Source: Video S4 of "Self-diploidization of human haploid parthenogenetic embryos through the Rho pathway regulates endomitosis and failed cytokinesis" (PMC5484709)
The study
The authors artificially activate donated, in vitro matured human oocytes (calcium ionophore A23187, then puromycin or 6-DMAP) without sperm. Eggs that extrude the second polar body and have one pronucleus are haploid parthenotes. Such embryos are known to contain some diploid cells later in development; the authors film them to ask how and when the change in ploidy arises.

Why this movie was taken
It is one of a set of example recordings of how individual haploid parthenotes behave during early cell cycles. One embryo is shown in one well (label "Well 5") of an EmbryoSlide in an Embryoscope incubator, at 37.5 °C. The image is greyscale transmitted light, with no fluorescent marker. Images were recorded every 10 min; the clock at lower right runs from 18.2 h to 37.9 h (its zero point is not stated). Some movie frames are repeats. No scale bar is given.

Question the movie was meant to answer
What happens to the nucleus and to the shape of the cell over this period, does the cell divide, and when?

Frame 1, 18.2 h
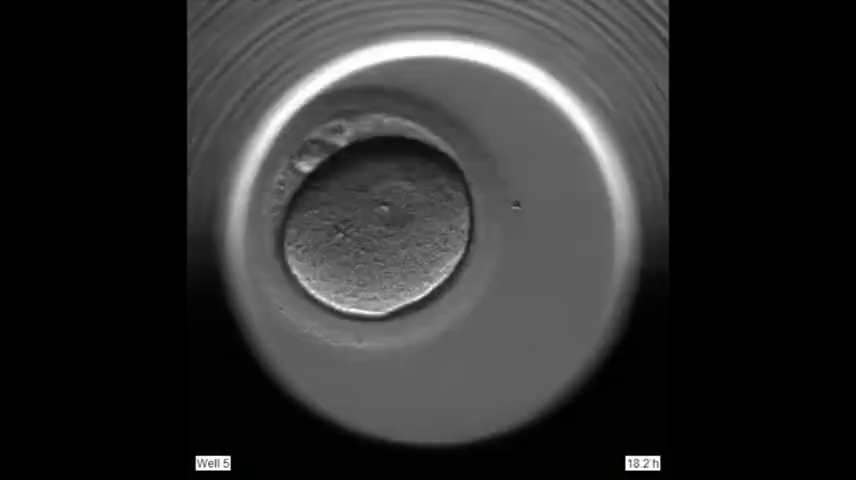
The system is a human egg started into development without sperm. The ionophore's calcium rise stands in for the sperm signal, and puromycin or 6-DMAP then lowers the kinase activity that holds the egg in meiosis II. An egg that still expels its second polar body keeps one set of 23 chromatids, which a single pronucleus encloses and replicates. Normally the pronuclear envelope then breaks down, a spindle segregates the chromosomes, and a furrow splits the egg in two. Sperm usually bring the centrioles, so this egg must probably organise its spindle poles from maternal material. If the chromosomes replicate but the cell fails to divide, a haploid egg could become diploid; the recording tests whether and when nuclear and cell division stay coupled.

At 18.2 h the parthenote is one undivided, smooth and slightly oval cell, about 16% longer than wide, with no furrow, inside its zona pellucida. Polar body material, apparently partly fragmented, lies in the perivitelline space along one side, though I cannot count the bodies reliably. Near the cell centre, a faint arc and a smoother patch beside a small refractile spot interrupt the granular cytoplasm; this is probably the pronucleus, with the spot possibly a nucleolar precursor body. If so, the egg is in interphase, but a single focal plane leaves this uncertain.

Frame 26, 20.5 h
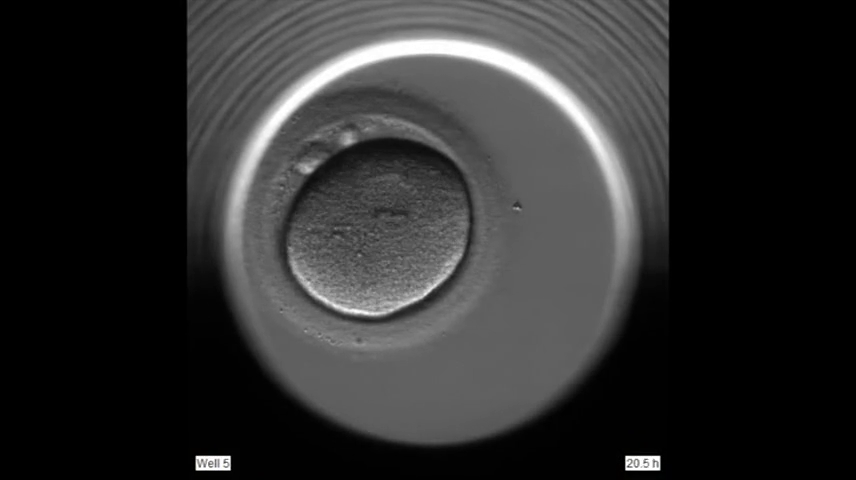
The parthenote is still one cell over these 2.3 h and probably remains in interphase. Its outline stays smooth and slightly oval with no furrow, so the cortex gives no sign of assembling a contractile ring. The small refractile body in the central, smoother cytoplasm is single until about 19.2 h, but two bodies lie side by side by 19.5 h and shift against each other until about 20.0 h; by 20.5 h only a short dark streak marks the place. If these are nucleolar precursor bodies, they are probably moving inside a pronucleus that is still intact, in and out of the focal plane; such bodies are known to be mobile in the pronuclei of fertilised human eggs, at about 3 to 4 µm per hour (PMC9853468).

The faint arc beside them persists, which argues mildly against the envelope having broken down, although the boundary is too weak to rule out an early stage of breakdown. DNA replication may be under way or finished, but transmitted light cannot show it. The polar body material stays in the perivitelline space, apart from a small change in one fragment.

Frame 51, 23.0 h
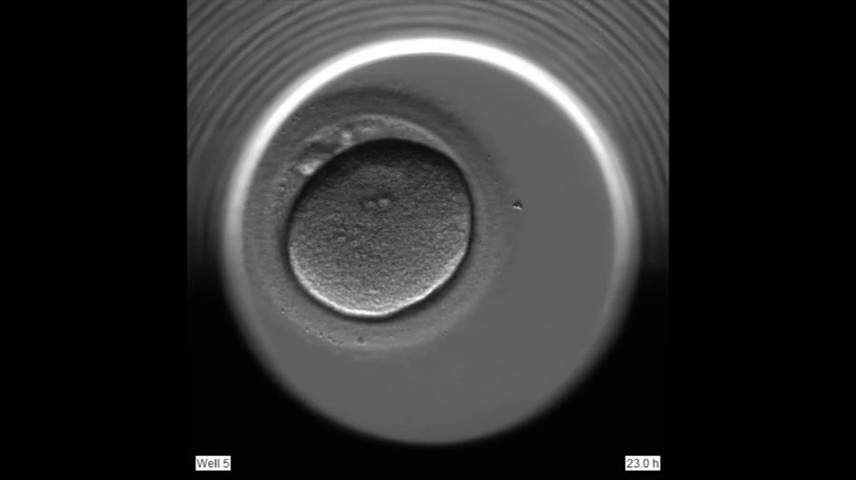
The parthenote still shows no sign of entering mitosis, and its pronucleus is probably intact. The refractile bodies that had faded to a dark streak return: a pair near 20.9 h, mostly one dominant spot from about 21.4 to 22.5 h, and two side by side at 23.0 h. Briefly, near 22.7 h, three bodies of unequal contrast lie together within a rounded outline, the clearest view so far of what is probably a single pronucleus holding several nucleolar precursor bodies. This reversible change fits bodies drifting through the focal plane better than fusion and splitting, and it weakens the earlier suggestion of early envelope breakdown, when such bodies normally disperse. The faint arc also persists, and its distance from the bodies, roughly one-sixth of the cell's diameter, is plausible for a human pronucleus. Even so, cytoplasmic inclusions beside an unseen nucleus could look similar.

The cortex remains smooth, without a furrow. The egg is probably completing S phase or waiting in G2 until cyclin B–CDK1 activity is high enough for mitosis, but neither DNA content nor kinase activity is visible here.

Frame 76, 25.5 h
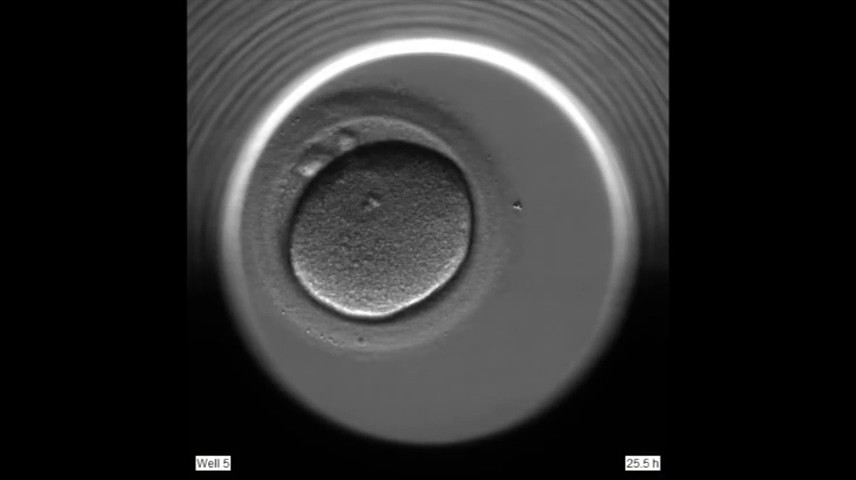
The parthenote remains one cell, and its pronucleus probably lasted until at least 25.0 h, so the wait before mitosis goes on. The paired refractile bodies give way to a single spot by 23.4 h, fade to a dark streak near 23.9 h, then return by 24.2 h and shift a little within the same central region. This repeats the earlier coming and going, as expected if nucleolar precursor bodies drift through focus.

Near 24.7 h the arc on the side toward the cortex and a smoother patch beside the spot are fairly clear, which supports an organelle-free nuclear space. By 25.5 h I can barely trace the arc, although a refractile spot persists. The envelope may be about to break down, but the arc has varied with focus before, so this is only a possibility.

The cortex shows no furrow. One polar body fragment becomes more compact and distinct, probably by moving or rounding up, with no evident link to the egg's cell cycle.

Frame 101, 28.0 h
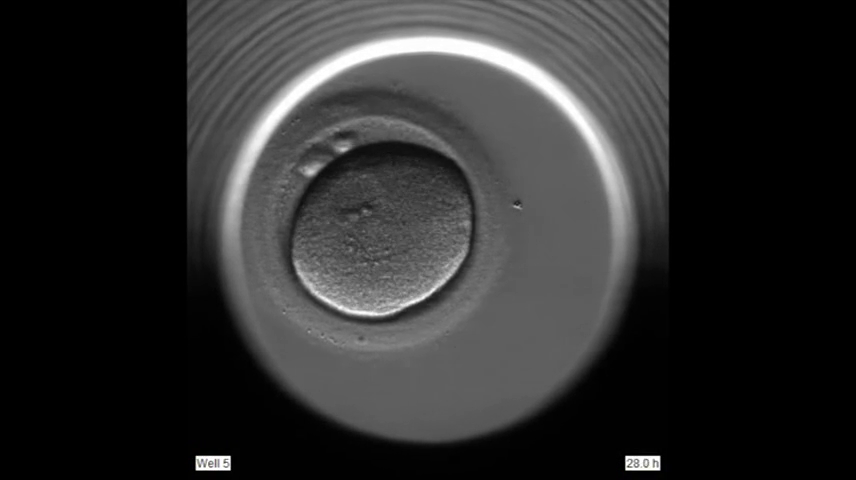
The parthenote is still in interphase, and its pronucleus has probably not broken down. At 25.9 h the arc on the cortical side is distinct again around a smoother patch. My suggestion at 25.5 h that breakdown might be near therefore now looks wrong, and the fading was probably a matter of focus. The refractile bodies are elongated at 25.9 h, clearly two at 26.4 h, a dark streak at 26.9 h, one compact spot at 27.2 h, and a spot beside a streak by 28.0 h. Bodies and arc have together shifted toward the polar body side by about a tenth of the cell's diameter since the hours before 23 h, as expected if an intact pronucleus is moving as a whole, perhaps along microtubules, while the nucleolar precursor bodies also move inside it. The arc is only faintly traceable at 28.0 h, so the nuclear state is less certain there.

The cortex stays smooth, with no furrow. Nearly ten hours without division is not by itself a delay, because the pronuclear stage of a human egg normally lasts many hours and the clock's zero is not stated. Coarser granules, present since the start, lie on the far side of the bodies from the arc, possibly organelle clusters.

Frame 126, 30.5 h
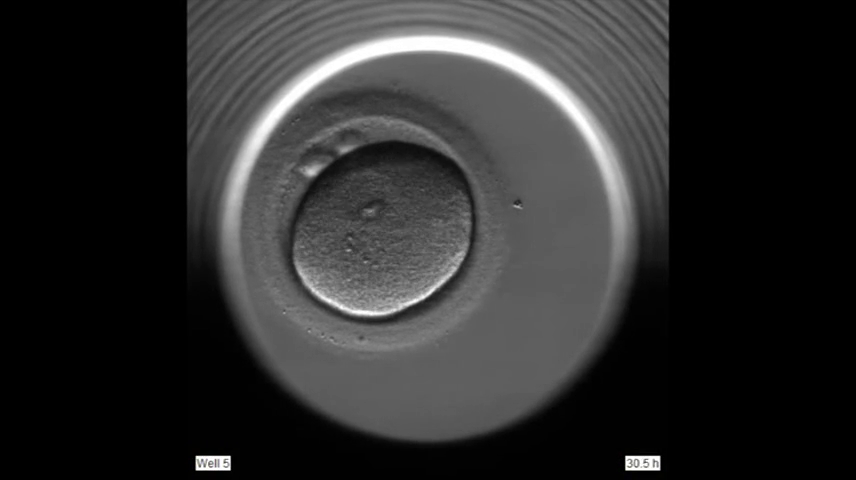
The parthenote remains an undivided interphase cell, and its pronucleus probably persists. Two refractile bodies are resolved for most of this interval: they lie side by side at 28.4 and 28.9 h, one fades at 29.2 h, and both are clear again at 29.7 and 30.0 h. Their orientation to each other changes while they stay in the same small central region, as expected of nucleolar precursor bodies moving within an intact envelope. A faint arc on the cortical side near 29.7 h gives weak support for that envelope.

By 30.5 h the parthenote shows one larger, elongated body. The two may have met and begun to fuse, as nucleolar precursor bodies can do in other oocytes and zygotes, but they may simply overlap along the optical axis, and earlier apparent pairings came apart again. The arc is hard to trace here, so envelope breakdown can be neither shown nor excluded.

The cortex forms no furrow, and the coarser granules stay clustered on the other side of the bodies, so the cytoplasm shows no reorganisation that would announce mitosis.

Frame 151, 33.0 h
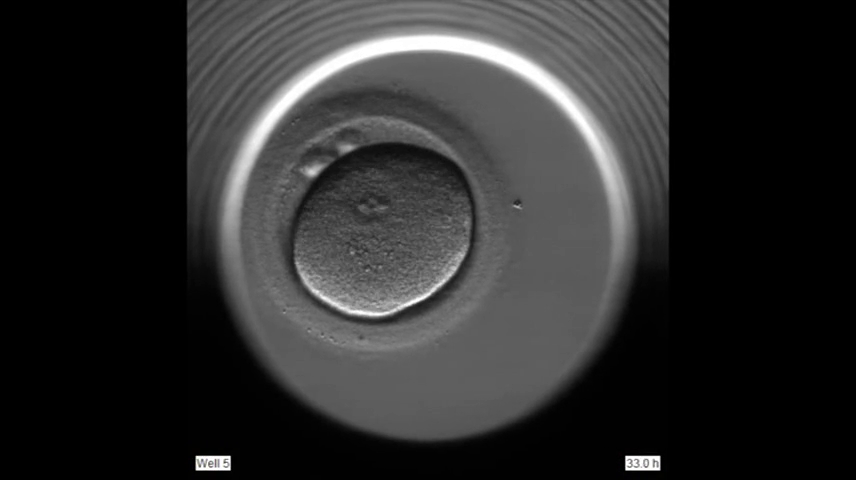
The parthenote still has not divided and most likely remains in interphase, with its nuclear material not visibly reorganised for mitosis. Two separate refractile bodies are clear again at 30.9 h, so the elongated body at 30.5 h was probably an overlap, and my suggestion of beginning fusion loses support. The bodies dim and flatten to a streak by 31.9 h, then return by 32.5 h. At 33.0 h they form a tight cluster of at least two, perhaps three or more, with a dark surround.

Their return argues that these probable nucleolar precursor bodies have not dispersed, as they normally would around envelope breakdown. The extra one may have drifted into focus. I cannot trace the arc convincingly, so an intact envelope is inferred rather than seen.

Coarser granules stay clustered on the far side of the bodies, with no clear change in number. The cortex shows no furrow, so the wait before any division continues.

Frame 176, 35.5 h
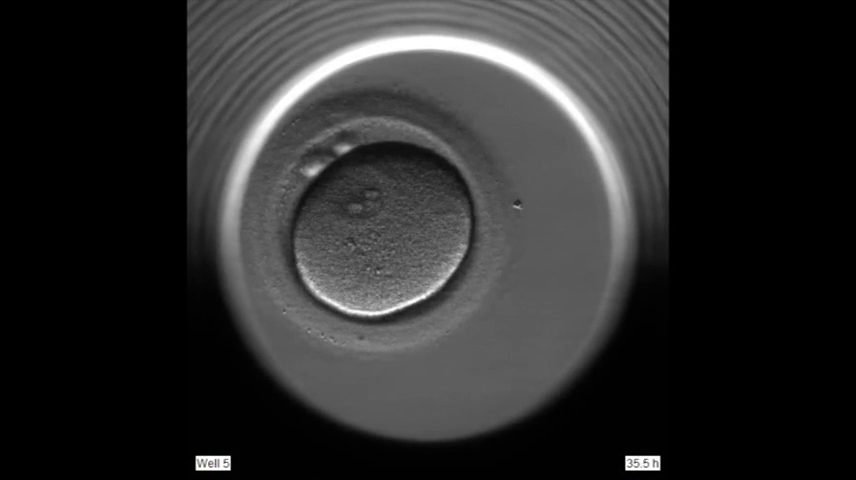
The parthenote has still not divided, and its probable nucleolar precursor bodies persist, so it most likely remains in interphase. Two bodies lie obliquely at 33.4 h and nearly merge at 33.9 h before coming apart. From about 34.9 to 35.4 h three separate bodies are resolved together, one of them fainter, inside a dark curved margin that nearly encircles them. This supports the third body suspected at 33.0 h and is good evidence of several bodies inside one nucleus whose envelope is intact. At 35.5 h two are clear, about a tenth of the cell's diameter apart, with the third only a faint shadow. Repeated approach without lasting fusion fits mobile bodies inside one nucleus. Their separation is not evidence of chromosome segregation, since chromosomes and spindle are invisible here.

The cell is still oval, but slightly less so by 35.5 h, when its length exceeds its width by about 14% instead of 16%. Rising cortical tension before mitosis could do this, but so could a small shift of the cell, and no furrow has formed.

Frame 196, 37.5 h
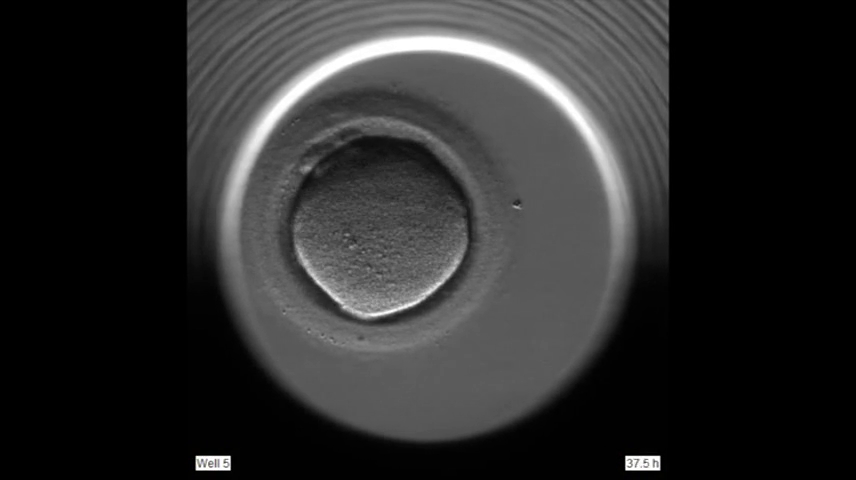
The parthenote has probably entered mitosis at last, with its pronuclear envelope breaking down between 36.2 and 36.4 h. From about 35.7 h the two clear refractile bodies travel from the polar body side toward the far side of the cell's midline, by nearly a fifth of the cell's diameter in about 0.7 h, and a broad arc brightens around them, so the whole pronucleus is probably moving inward. At 36.2 h the bodies are faint beneath the arc; by 36.4 h bodies and arc are gone, leaving evenly granular cytoplasm. Earlier fadings reversed, but this loss lasts through 37.5 h, as expected when CDK1 activity disassembles the lamina and nucleolar precursor bodies disperse. A sister parthenote that later cleaved lost its pronucleus just as fast. A nucleus drifting out of focus remains possible but is less likely. A spindle may now be forming, but it is not visible.

The cortex changes at the same time. The oval cell rounds up: its excess of length over width falls from about 14% at 35.5 h to 9% at 36.2 h and 2% at 37.5 h. It bulges toward the polar bodies, whose material looks flattened and fainter by 37.5 h, while the two opposite ends of its former long axis, each about a quarter-turn from the polar bodies, draw in from about 36.0 to 36.4 h. Mouse zygotes round up in this way at envelope breakdown (PMC8713988), so rising cortical actomyosin tension is a probable cause. By 37.5 h these flanks are straight and a small notch sits beside one of them. No furrow crosses the cell, so it has not divided.

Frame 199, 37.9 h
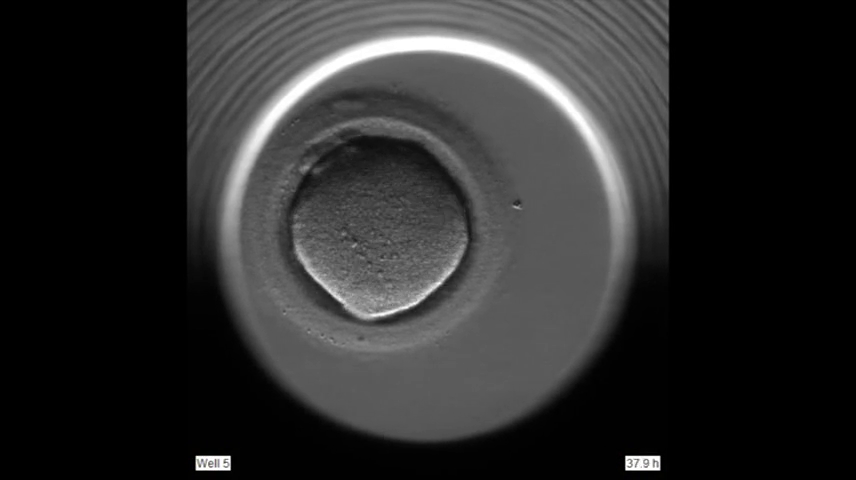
The parthenote's cortex keeps deforming after the probable envelope breakdown, but the cell has not divided when the recording ends. The cell bulges a little further toward the polar bodies, and the two opposite flanks about a quarter-turn from them stay straight, each drawn in by about 5% of the cell's diameter since 35.5 h. Between one flank and its neighbour the margin forms a blunt corner, roughly opposite the polar bodies, and the small notch beside it persists. Cortical actomyosin is probably contracting unevenly. The paired flattening could be a broad start of constriction, but neither flank indents into the cell, so uneven or ineffective contraction is equally possible.

Neither the refractile bodies nor the arc returns, which strengthens the case for breakdown between 36.2 and 36.4 h; the remaining coarse granules look like cytoplasmic inclusions. A spindle and the chromosomes remain invisible. Fertilised human eggs cleave on average about 2.6 to 3.1 h after breakdown (PMC11989818), and a sister parthenote began to furrow about 3 h after its own, having stayed nearly circular until shortly before. An undivided cell 1.5 h after breakdown therefore does not show failed cytokinesis, and its early angular shape is unlike that sister's. Whether this embryo divides or becomes diploid cannot be decided here.

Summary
A human egg activated without sperm should replicate one maternal chromosome set inside a single pronucleus, break down the envelope as CDK1 activity rises, segregate chromatids and cleave. Separating chromosomes without splitting the cell, or replicating again without mitosis, could make it diploid.

This parthenote stayed one slightly oval cell from 18.2 h to about 35.5 h. Up to three refractile bodies, probably nucleolar precursor bodies, moved near the cell centre with a faint, intermittent arc that is probably the pronuclear envelope; near 22.7 h and from 34.9 to 35.4 h three bodies lay together inside a rounded outline. Bodies and arc drifted slowly toward the polar body side. The bodies' repeated fading and return suggests movement through focus inside a persisting pronucleus, so interphase was probably long.

From 35.7 h the bodies moved back inward, and between 36.2 and 36.4 h bodies and arc disappeared and did not return, so the envelope probably broke down. The cell rounded up over the same period, its excess of length over width falling from about 14% at 35.5 h to 2% at 37.5 h. It bulged toward the polar bodies, while two opposite flanks a quarter-turn from them flattened. By 37.9 h it had a blunt corner and a small notch. No furrow crossed it. DNA content, chromosomes and spindle were not visible.

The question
The movie answers this partly. The nucleus probably persists as a single pronucleus until 36.2 h and breaks down by 36.4 h; the bodies present at 23.0, 30.5 and 35.5 h, and absent from 36.4 to 37.9 h, support this, although one focal plane cannot fully exclude a nucleus drifting away. The cell is oval to 35.5 h, rounds up around breakdown, and becomes angular by 37.5 to 37.9 h. It does not divide during the recording, which the frames show clearly. Filming ends 1.5 h after probable breakdown, whereas a sister parthenote that divided furrowed about 3 h after its own, so the movie shows neither later division, nor failed cytokinesis, nor a change in ploidy.

The authors' caption classes this embryo as endocycling: an extended pronuclear phase in which more than one cell cycle occurred. The frames fit an extended pronuclear phase, since two sister parthenotes lost their pronuclei at about 29 and 31.4 h on their own clocks, if those clocks share a zero. A second round of replication cannot be seen in transmitted light; long arrest after a single S phase would look the same.

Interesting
The parthenote becomes angular within about an hour of probable breakdown, while the dividing sister stayed nearly circular until shortly before its furrow. The two flattened flanks face each other, so a broad, early or ineffective constriction may be starting, or the cortex may only be contracting unevenly. The deformation is certain, its cause is not; live actin, myosin and chromosome imaging, continued for several hours, could separate these.

The probable nucleolar precursor bodies meet and part repeatedly without lasting fusion, and three are still separate about an hour before breakdown. Such bodies co-localise with chromatin (PMC9853468), so they may be anchored to separate chromatin regions, or merely overlap in projection. I am moderately sure they do not fuse; z-stacks with DNA and nucleolar labels would test this.

The cell's cross-section falls by about 6% between 18.2 and 35.5 h, mainly on the polar body side, then stops shrinking around breakdown. Two sister parthenotes shrink by about 3% over shorter times before theirs, and mouse zygotes also decline to a low area near breakdown (PMC8713988). The egg may lose water or tighten its cortex before mitosis. I am fairly sure of the smaller cross-section but not of a volume loss, because rotation could mimic it; volume measurements from z-stacks, with osmolarity or actomyosin perturbation, would help.

